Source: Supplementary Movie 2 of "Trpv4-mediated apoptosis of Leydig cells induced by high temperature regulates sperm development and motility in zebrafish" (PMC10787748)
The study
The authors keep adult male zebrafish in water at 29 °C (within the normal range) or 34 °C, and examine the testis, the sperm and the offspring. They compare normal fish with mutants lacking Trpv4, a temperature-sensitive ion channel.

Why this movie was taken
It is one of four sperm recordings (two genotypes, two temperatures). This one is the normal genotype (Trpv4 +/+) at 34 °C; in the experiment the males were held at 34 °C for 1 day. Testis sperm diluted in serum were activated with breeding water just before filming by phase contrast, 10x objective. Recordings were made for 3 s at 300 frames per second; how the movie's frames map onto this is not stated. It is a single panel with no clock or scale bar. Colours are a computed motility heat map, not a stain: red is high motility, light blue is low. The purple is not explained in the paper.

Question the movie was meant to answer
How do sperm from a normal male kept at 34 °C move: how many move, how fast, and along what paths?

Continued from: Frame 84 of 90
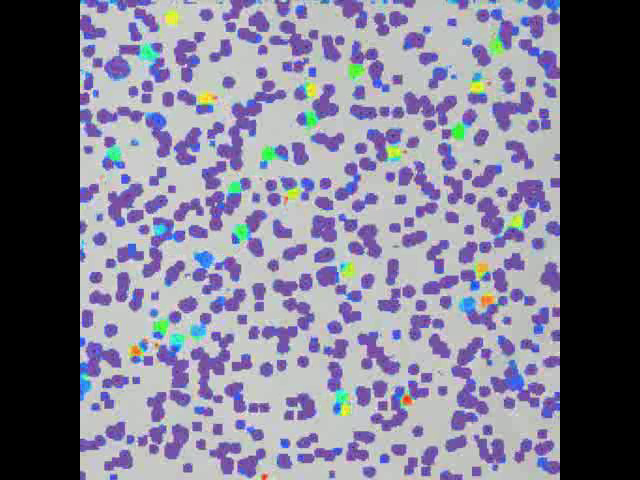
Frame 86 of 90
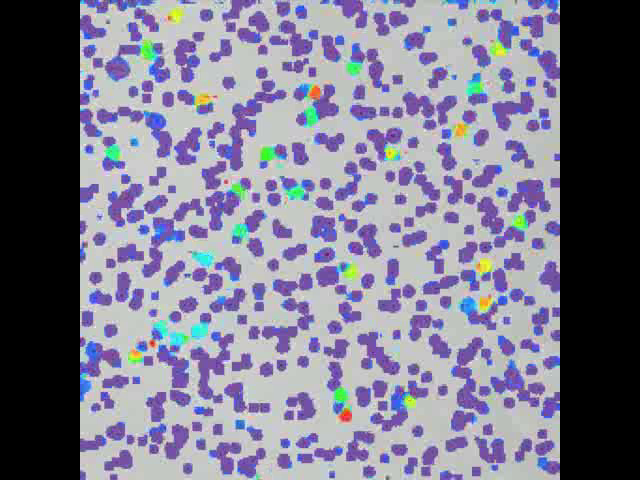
The flagella keep driving their sperm over what is effectively one short step of travel. Three swimmers in the left half, on three different headings, each carry a small high-scoring mark on the side away from travel. One of them heads down and right, opposite to many of its neighbours, so the marks follow each cell's own direction, as trailing tails should.

Near the bottom, the overlapping pair resolves clearly, with the lower sperm at the top score, so contact did not hold them together. The head-on pair near the top narrows its gap again but has not met. Toward the right margin, the two circling swimmers keep parting, the lower one edging toward the weak neighbour.

The lone lower-right sperm loses score while advancing at about its usual pace, so this brief swing is not loss of propulsion. Two low-scoring patches left of mid-field change oppositely in place, consistent with weak or restrained beating. No resting sperm clearly joins in.

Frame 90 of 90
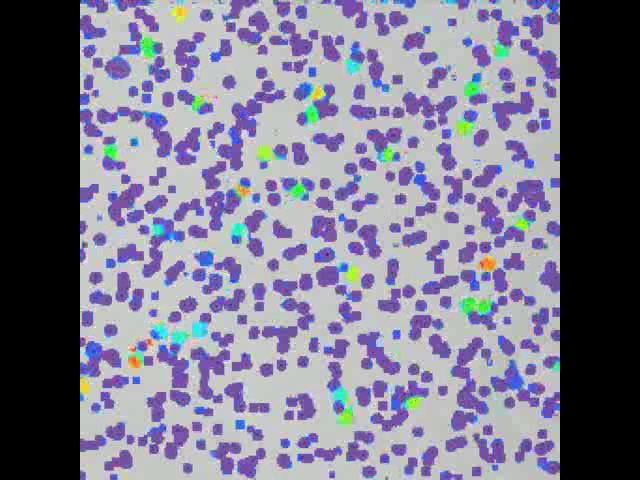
The flagella are still driving the active sperm as the recording ends, with no general loss of pace. Left of mid-field, one sperm continues down and right as its score climbs, while others go left or upward. In the lower left, the looping sperm heads downward with high-scoring marks left behind it, again fitting a trailing tail.

Only one short step separates these views, so the small advance of the lower sperm near the bottom, as it loses its top score, does not mean it has stopped. Toward the right margin, the weak sperm gains a middling score in place as the swimmer beside it drops, possibly through jostling or renewed weak beating. Signals at both side margins are probably swimmers crossing the edge.

Overall, a small minority of hundreds of sperm progress, and most of them circle. Of 28 swimmers followed, 17 completed at least one full turn, six came round half a circle or more, and five ran nearly straight. Both turning senses occur, with counterclockwise the commoner, which points to each cell's own asymmetric beat rather than flow. Without a scale or confirmed timing absolute speed is unknown, and this movie alone cannot tie the circling to heat or Trpv4.

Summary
Zebrafish sperm are thought to start swimming when fresh water lowers osmolality; ion fluxes then let dynein bend the single flagellum, fuelled by a limited ATP store. Activation itself preceded this recording. At frame 1 the sperm were already divided: a few dozen scored as motile among hundreds that kept their places, and this division lasted to frame 90. The main behaviour of the swimmers is circling. Typical headings had turned about 30° by frame 8, a quarter circle by frame 18, half by frame 38 and a full turn by about frame 70. Each cell mostly held one sense, more often counterclockwise than clockwise; mixed senses and motionless neighbours argue against flow. Many encounters and partings (right-hand pair at frames 18–38 and 64–86, lower left at 28–44, bottom pair at 18 and 78) arise where circles cross. High-scoring marks behind heads, clearest at frame 48, probably report the sweeping tail. Average pace did not fall, so ATP exhaustion was not shown. Some cells changed score in place. Each picture is held for about two frames, so there are only 45 distinct views, and frames cannot be converted reliably into seconds.

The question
The movie answers most of this. How many: about 30 sperm score clearly at any time among more than 500 heads, a small minority that stays similar throughout. Overlap hides cells, some cross the margins, and the unexplained marking is only presumed to mean non-progressive. How fast: only relative speeds are available. The fastest cell moves nearly three times as fast as the slowest, and mean pace is the same early and late. Paths: mostly circles. Of 28 swimmers followed, 17 completed at least one turn, six came round half a circle or more, and five ran nearly straight. A typical circle is about three marking widths across and takes roughly two-thirds of the recording. Identities through overlaps were inferred from continuity of path, speed and score. In the companion recording of the same genotype at 29 °C, swimmers run mostly straight and about twice as far per picture. That fits an effect of warmth, but with one field each, and assuming equal scale and timing, it cannot establish one.

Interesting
1. Most swimmers circle here, whereas most paths in the three companion recordings, including the mutant at 34 °C, are much straighter. In zebrafish sperm, released calcium increases path curvature (PMC4749565), and Trpv4 passes calcium, so warmth may raise flagellar calcium through Trpv4. Sure of the circling; the cause is a guess, since time after activation, depth near the glass or this male could explain it. Test with replicate males, fixed delay after water, calcium imaging and a Trpv4 blocker.

2. Score and progress separate only briefly. Averaged over a track, faster cells clearly score higher (correlation about 0.95), but single scores flicker while a cell advances evenly (frames 70, 78). The map may momentarily sample tail sweeps. Fairly sure of the pattern, less of the cause. Test by tracking heads and flagella in the raw video.

3. Some sperm change score in place (for example, the weak cell toward the right margin and one left of mid-field, frames 24–90). They may have working flagella but be held by glass or neighbours, so counting swimmers would underestimate activation. Moderately sure; jostling is an alternative. Test with higher-magnification imaging, non-stick coating and dilution.

